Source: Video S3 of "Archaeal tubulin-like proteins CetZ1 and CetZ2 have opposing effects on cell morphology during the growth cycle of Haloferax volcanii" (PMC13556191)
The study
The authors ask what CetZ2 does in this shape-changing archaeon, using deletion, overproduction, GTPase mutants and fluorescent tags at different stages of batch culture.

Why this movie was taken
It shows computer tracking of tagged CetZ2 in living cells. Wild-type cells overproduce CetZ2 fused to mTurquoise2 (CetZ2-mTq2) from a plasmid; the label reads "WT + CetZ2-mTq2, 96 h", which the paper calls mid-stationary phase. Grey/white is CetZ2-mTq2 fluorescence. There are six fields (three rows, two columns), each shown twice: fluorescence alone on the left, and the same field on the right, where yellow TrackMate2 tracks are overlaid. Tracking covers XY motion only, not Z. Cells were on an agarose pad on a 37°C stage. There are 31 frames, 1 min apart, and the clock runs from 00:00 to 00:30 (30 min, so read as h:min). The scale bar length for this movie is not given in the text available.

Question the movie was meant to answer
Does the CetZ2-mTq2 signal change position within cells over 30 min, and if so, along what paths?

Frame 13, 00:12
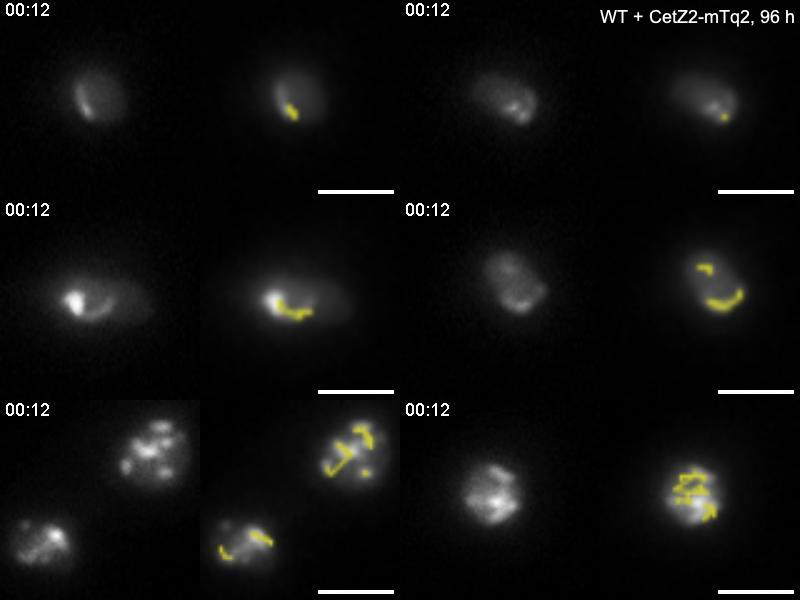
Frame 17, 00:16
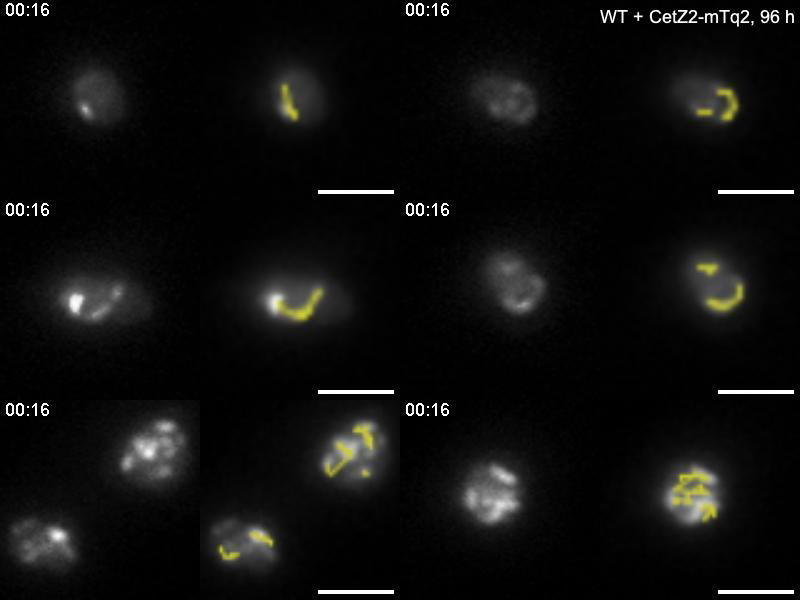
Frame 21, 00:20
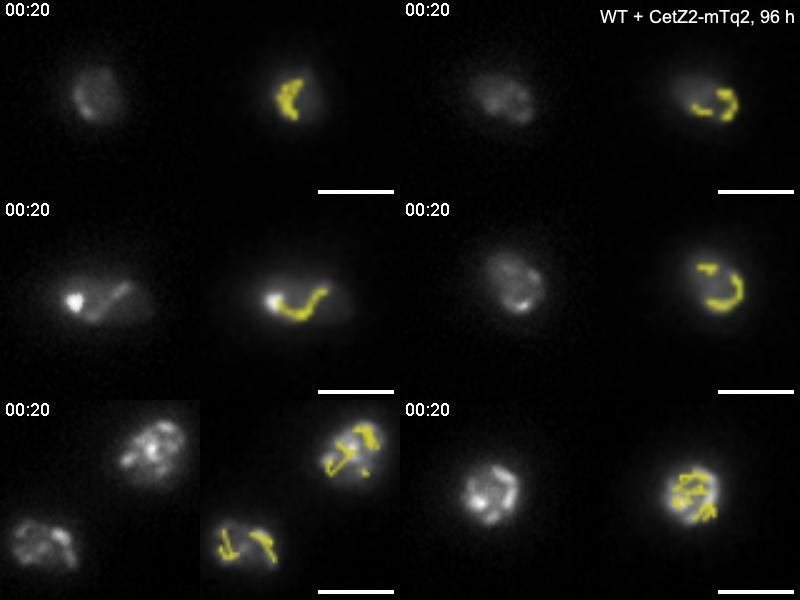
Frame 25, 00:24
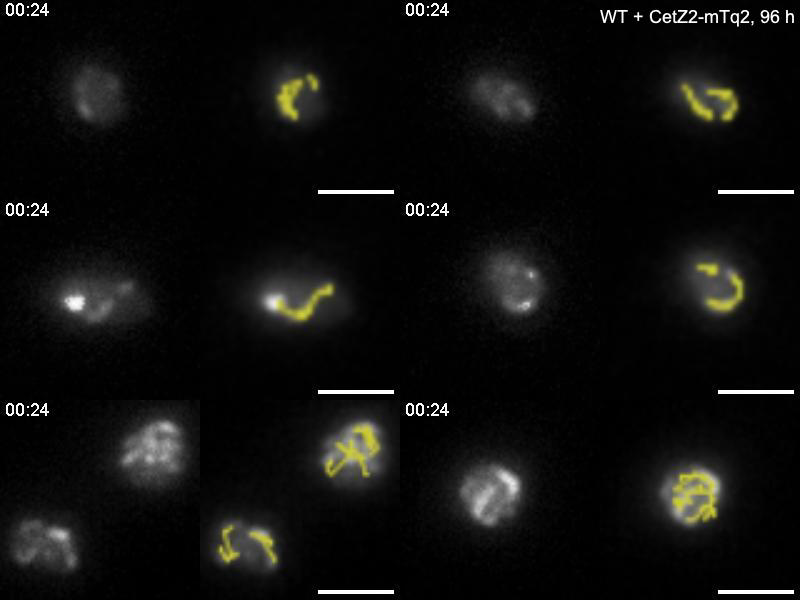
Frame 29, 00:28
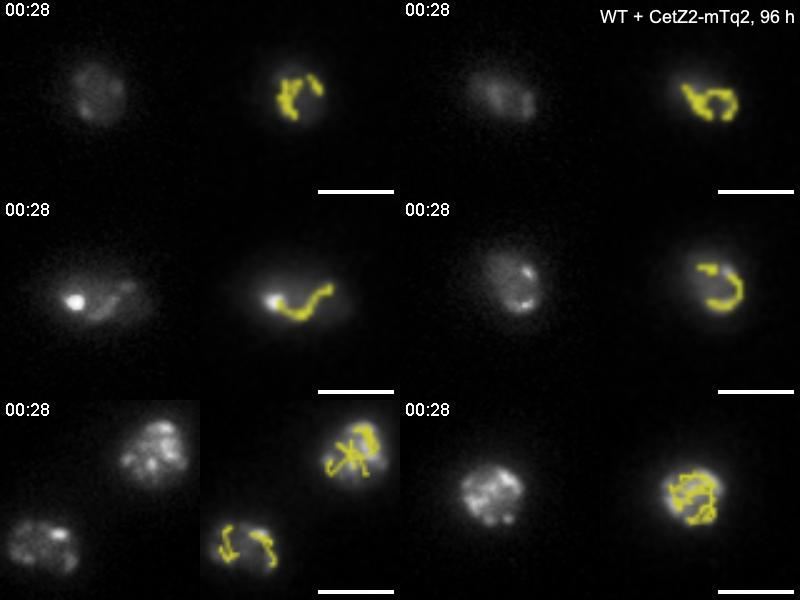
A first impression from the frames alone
One stationary focus releases CetZ2 pieces repeatedly, and in the same direction. Frames: a piece separates at about 00:13 to 00:14 and travels around the edge to the opposite side by 00:28 (about 140 degrees, near 10 degrees per minute by eye). A second line leaves the same focus in the same direction from about 00:18. Inference: the source seems polarised, and repeated emission from one site is hard to explain by random reassembly. This rate is about a tenth of a cell diameter per minute; for a cell a few micrometres wide it would be clearly slower than the tens of nanometres per second known for bacterial FtsZ treadmilling, though the scale here is not given. The signal is faint by the end.

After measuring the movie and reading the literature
One still CetZ2 patch sheds two moving pieces
In one cell of a salt-loving archaeon, a bright patch of the tubulin-like protein CetZ2 stays still at the cell edge and twice sends out an arm that breaks off and creeps away in the same direction, but other cells rarely repeat this and a neighbouring cell's patch sheds both ways.

CetZ2 is a tubulin-like protein that helps Haloferax volcanii stay plate-shaped in stationary phase. The claim is that one still patch repeatedly gives off pieces that travel one way around the cell edge.

The evidence against a broad form of this comes first. An automatic tracker found two same-direction releases in 0 of 35 other cells in dynamic conditions. It also recovered only one of the two releases in the claimed cell, so it cannot prove absence; but nothing here shows that the pattern is common. A shuffle test was marginal for one track and failed for the other.

In the claimed cell itself the observation holds. The patch stays at 111-132 degrees in every frame. An arm grows out, a gap opens at frames 14-15, and the freed arc later shows a leading and a following spot. A second arm separates at frames 20-21 and goes the same way. The leader and second piece make 21 forward steps and none backward. Early speed is 3.3-3.9 nm/s, later about 1.6. Because the patch stays put, cell rotation is ruled out. Whether one piece truly covers about 140 degrees depends on a 14-pixel link at frames 16-17.

The polarity claim is weaker. In the neighbouring field R1C2 one patch releases tracks both ways, seen in the kymograph and at four tracker settings, though not under the strictest limit. At least one outward release is found in 3-4 of 4 single-cell fields of this movie, 2-7 of 35 cells in the matching movies, depending on settings, and 0-1 of 62 cells in static conditions.

Motion as such is absent or small at 72 h, 120 h, without CetZ1 and in GTPase mutants, as the authors report; Fig. S7 agrees. Treadmilling is therefore a reasonable explanation, but turnover of subunits is untested, and CetZ2 could ride on CetZ1 polymer. The patch fades while it sheds, so overproduction or imaging stress may contribute; against this, the bright clusters of Fig. S4G do not visibly shed. Intensity cannot settle it because of histogram-matching correction.

The paper already reports circling in 42% of cells and proposes treadmilling. I found no fixed source or repeated release in the passages read, but main Fig. 4 could not be opened. FtsZ is about ten times faster; Salactin grows repeatedly from poles at 3.88 nm/s but collapses. What remains new is one cell, two releases and one interval: a lead for kymographs at 5-10 s in many cells, at low light.

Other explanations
1) Cell rotation: excluded for this cell; the focus stays while pieces move; under 2%.
2) Rolling or focus drift: the centroid shifts only a few pixels and this cannot separate pieces from a fixed patch; about 3%.
3) New patches appearing at successive sites, or 1-min aliasing: against it, 21 forward and 0 backward steps in two tracks; for it, the frame 16-17 jump. About 15% for the leader's link to the first arc.
4) Whole filaments carried along the membrane, or CetZ2 riding on CetZ1 polymer: not separable here; about 20%.
5) Overproduction cluster breaking up, or a response to imaging: about 25% as a contributor to the timing. For it: thresholded focus signal falls from about 14,000 to 3,000 and pieces slow together near frame 26-27; automatic onsets in the main movie are all at frames 14-23. Against it: the bright 1 mM clusters in Fig. S4G stay in place for 15 min with no visible shedding. The fade is not quantitative because the paper's processing includes histogram-matching bleach correction.
6) Chance that two ordinary circling pieces passed the same still patch: about 10-15%, given 0 of 35 repeats; against it, both arms are continuous with the patch before separating.

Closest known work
Nearest: PMC13556191 (source, opened in part): same movie; directional circling and treadmilling already proposed. Left as new: a still patch that releases twice in one cell.
PMC10746226 (Salactin, passages opened): haloarchaeal actin-like filaments grow repeatedly from one pole at 3.88 nm/s, close to the speed here, but collapse within a frame; no detached travelling pieces in the passages read.
PMC6386697 (S. pneumoniae FtsZ, passages opened): treadmilling at 32.4 nm/s with same-direction reappearance times; it cites E. coli 27.8 and B. subtilis 32 nm/s. Same protein superfamily, about ten times faster; rings move out from septa.
PMC11621097 (CetZ1 and MinD, passages opened): polar CetZ1 patches; no release from a source in those passages.
PMC4244570 (PhuZ, abstract only): filaments anchored near a pole, dynamic instability.

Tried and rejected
Time-shuffled ridge scores: marginal for the leader, failed for the second line. Automatic release counting: found 1 of 2 releases in the claimed cell at every setting and gave 0 of 35 repeats elsewhere; kept as a result against frequency, but too insensitive to prove absence. False-positive check: 0-1 of 62 static-condition cells score any release. Intensity mass balance dropped because of histogram matching. The first elliptical kymograph crashed, redone. My earlier by-eye examples of branching in S2 cells are not used as counts.

